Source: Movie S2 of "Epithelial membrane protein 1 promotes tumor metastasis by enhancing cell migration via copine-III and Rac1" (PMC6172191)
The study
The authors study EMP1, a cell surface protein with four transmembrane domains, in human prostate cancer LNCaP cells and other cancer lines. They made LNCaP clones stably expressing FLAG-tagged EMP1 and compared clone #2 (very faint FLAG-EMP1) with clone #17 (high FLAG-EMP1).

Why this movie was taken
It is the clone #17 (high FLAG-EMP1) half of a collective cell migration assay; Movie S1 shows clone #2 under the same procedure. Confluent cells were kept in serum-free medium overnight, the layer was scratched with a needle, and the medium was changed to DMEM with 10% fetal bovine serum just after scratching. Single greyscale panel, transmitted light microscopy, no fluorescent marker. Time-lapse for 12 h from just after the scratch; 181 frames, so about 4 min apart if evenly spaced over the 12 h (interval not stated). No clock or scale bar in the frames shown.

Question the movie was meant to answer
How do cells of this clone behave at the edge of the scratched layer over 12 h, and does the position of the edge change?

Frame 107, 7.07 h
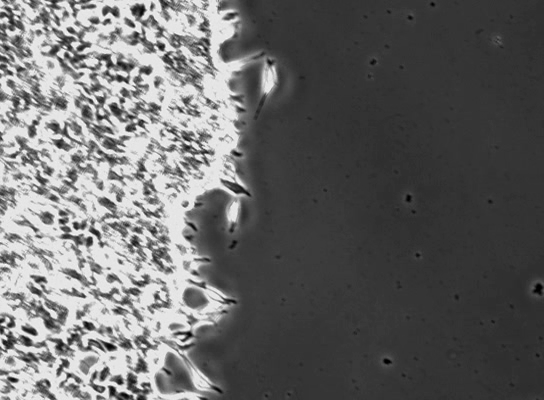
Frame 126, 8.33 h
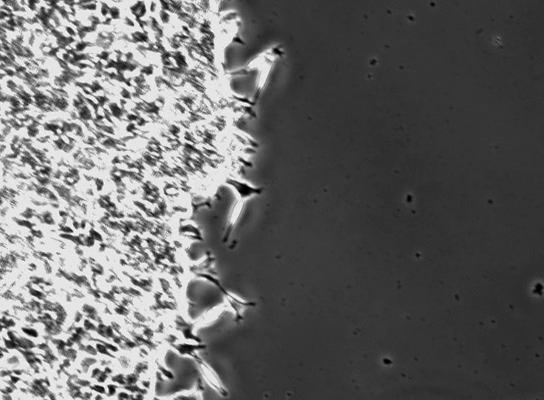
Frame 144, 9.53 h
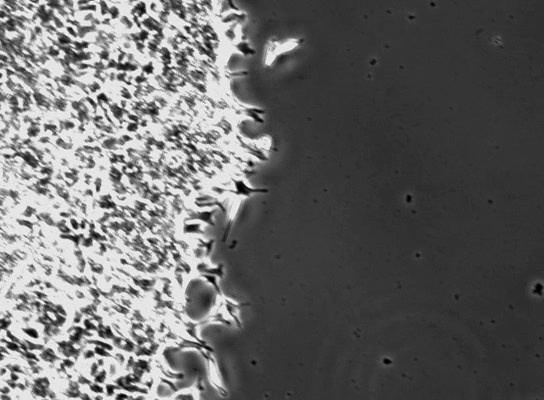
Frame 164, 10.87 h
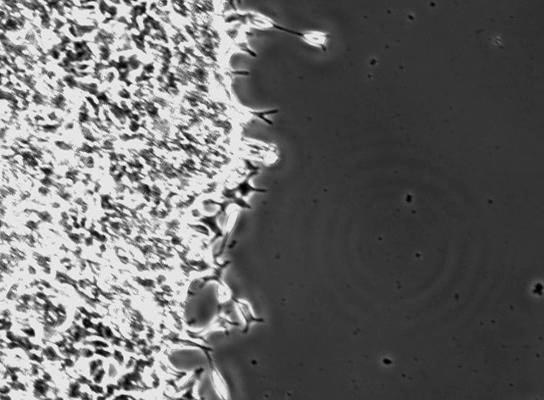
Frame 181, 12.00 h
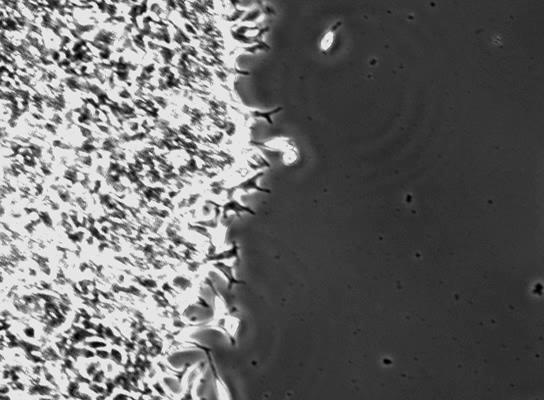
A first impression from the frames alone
Two compact bright bodies draw apart on a long thin thread that then vanishes: separating neighbours, or a division outside the sheet?. Seen: one elongated body at 8.5 to 9.2 h becomes short, bright and two-lobed at 9.5 h and shows two bright bodies at 9.9 h. A straight dark thread lengthens between them until 10.9 h and is absent by 11.3 h. Established: shortening, rounding, splitting into two similar bodies and a thin bridge also occur in cytokinesis, and daughters can pull a bridge apart by migrating. Inference: the notes favour two neighbours that met earlier, which remains reasonable, but the cell count before 9.5 h was never resolved. If no second cell left with the escaped one, this is division. If two did, the thread is a stretched adhesion or membrane tether of notable length and strength.

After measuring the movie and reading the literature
Two joined cells part on a thread
In one movie, a cancer cell that had left a scratched sheet was joined by a second cell from the sheet; the pair came loose, pulled apart on a thread about 50 µm long, and once the thread was gone one cell was at the sheet edge and the other was alone in the gap.

What is missing comes first: there is no nuclear marker, so cells cannot be counted while the two bodies overlap for about 35 minutes, and no label says what the thread is made of. This is one pair in one movie.

The first reader asked whether a two-lobed body outside the sheet was dividing or whether two neighbours were parting. Tracked backwards, it was almost certainly two cells. The first left the sheet at about 5.6 h when its tail gave way and stayed alone just outside the margin. From about 6.7 h a second bright cell with its own dark front grew out of the margin towards it, and at frame 120 the two are still separate. After contact the joined object had two tails to the sheet, one breaking at frame 140 and the other at 143. The pair moved off, shortened and from frame 146 showed two ring-like bodies.

One measurement is weaker than it first looked. At the moment of joining the areas add up (309 and 338 against 657 pixels), but that depends on where the second cell is cut from the sheet. Once free of the sheet, the joined object is 1.4 to 1.9 times one cell. Overlap may explain this, but area alone does not prove two cells; the separate bodies and tails carry the argument. A division remains possible at about 4%, opposed also by the absence of a single rounded cell beforehand.

The bodies drew apart on a straight dark thread that grew from 6 pixels at frame 152 to 30 pixels, about 49 µm, at frame 165 (scale). It thinned at 166 and was gone at 167, about 11.07 h. In that frame the outer cell shrank and its centre moved 6 pixels outward; it then stayed almost still for 40 minutes. Tension is plausible but not shown, because its shape collapsed at the same time.

The low-EMP1 movie has no escaping cell in any frame, so it offers no comparison and EMP1 cannot be credited.

The paper says only that some cells moved far from the front; Fig. 3g is its only figure of this assay, and the thread falls between its stills. At 9 h the object in the still is two cells. The nearest paper opened describes tethers of 20 to over 100 µm drawn out between departing 4T1 carcinoma cells, and LNCaP cells are known to have bridges of similar length. The event is real but familiar in kind.

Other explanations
1. Cytokinesis outside the sheet, about 4%. For: two similar bodies, thin straight bridge, joined area below two cells, no nuclear marker. Against: the joined object was assembled from two bodies with two tails; no single rounded ball before the split (object about 41 x 20 px at frames 145-147); inner body has its own ruffling front at 146-152.
2. Second body only a protrusion of a sheet cell, about 1%. For: the less-than-double area. Against: a full-sized body follows the front out and its tail breaks behind it at frame 140; with the protrusion reading, the two bodies at 151 would again need a division.
3. Nature of the thread, unresolved: (a) tail of the outer cell stuck to its neighbour, (b) junction-anchored tether as in 4T1, (c) tunnelling nanotube. (a)/(b) preferred because it is drawn out of a broad contact and lasts only about an hour; inference.
4. Optical or splice artefact: rejected. Thread up to 52 grey levels below a background of 52 with noise about 1.5, present for 15 frames, no drift.

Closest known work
Nearest: PMC5862898 (opened). 4T1 mammary carcinoma cells form clusters joined by tethers 20 to over 100 µm long, arising after division or merger, drawn out as cells leave; about 50% complete a departure-return cycle, while H1299 tethers are unstable (about 4% maintained). Same: tether drawn between departing carcinoma cells in phase contrast, same length. Differs: cell line, scratch edge, tether lost, no labels.
PMC6534589 (opened): LNCaP cells have thin bridges 16.9-110.8 µm (median 41.1), called TNTs. Same line and length; fixed cells, no pulling apart in the passages read.
PMC4398973 (opened): fly hemocytes build tension in contact and recoil on parting; different cell and scale.
Abstracts only: PMC11762852, PMC13237313, PMC12410839.
Left as new: only the sequence of escape, contact with a follower, joint release and thread loss at a scratch edge, seen once.

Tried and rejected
Division: unlikely on backward tracking. Clean area doubling as proof of two cells: tried at five thresholds and with three crop lines and withdrawn; ratio after full release is 1.4-1.9. Threshold splitting of the joined body: uninformative. Outer cell's outward step as elastic recoil: not accepted. Second thread: the one round bright cell at the edge near (275,140), frames 150-181, shows none; this was a look by eye, not a full search. Which original cell became the lone one: not resolved. Drift and repeated frames: none.

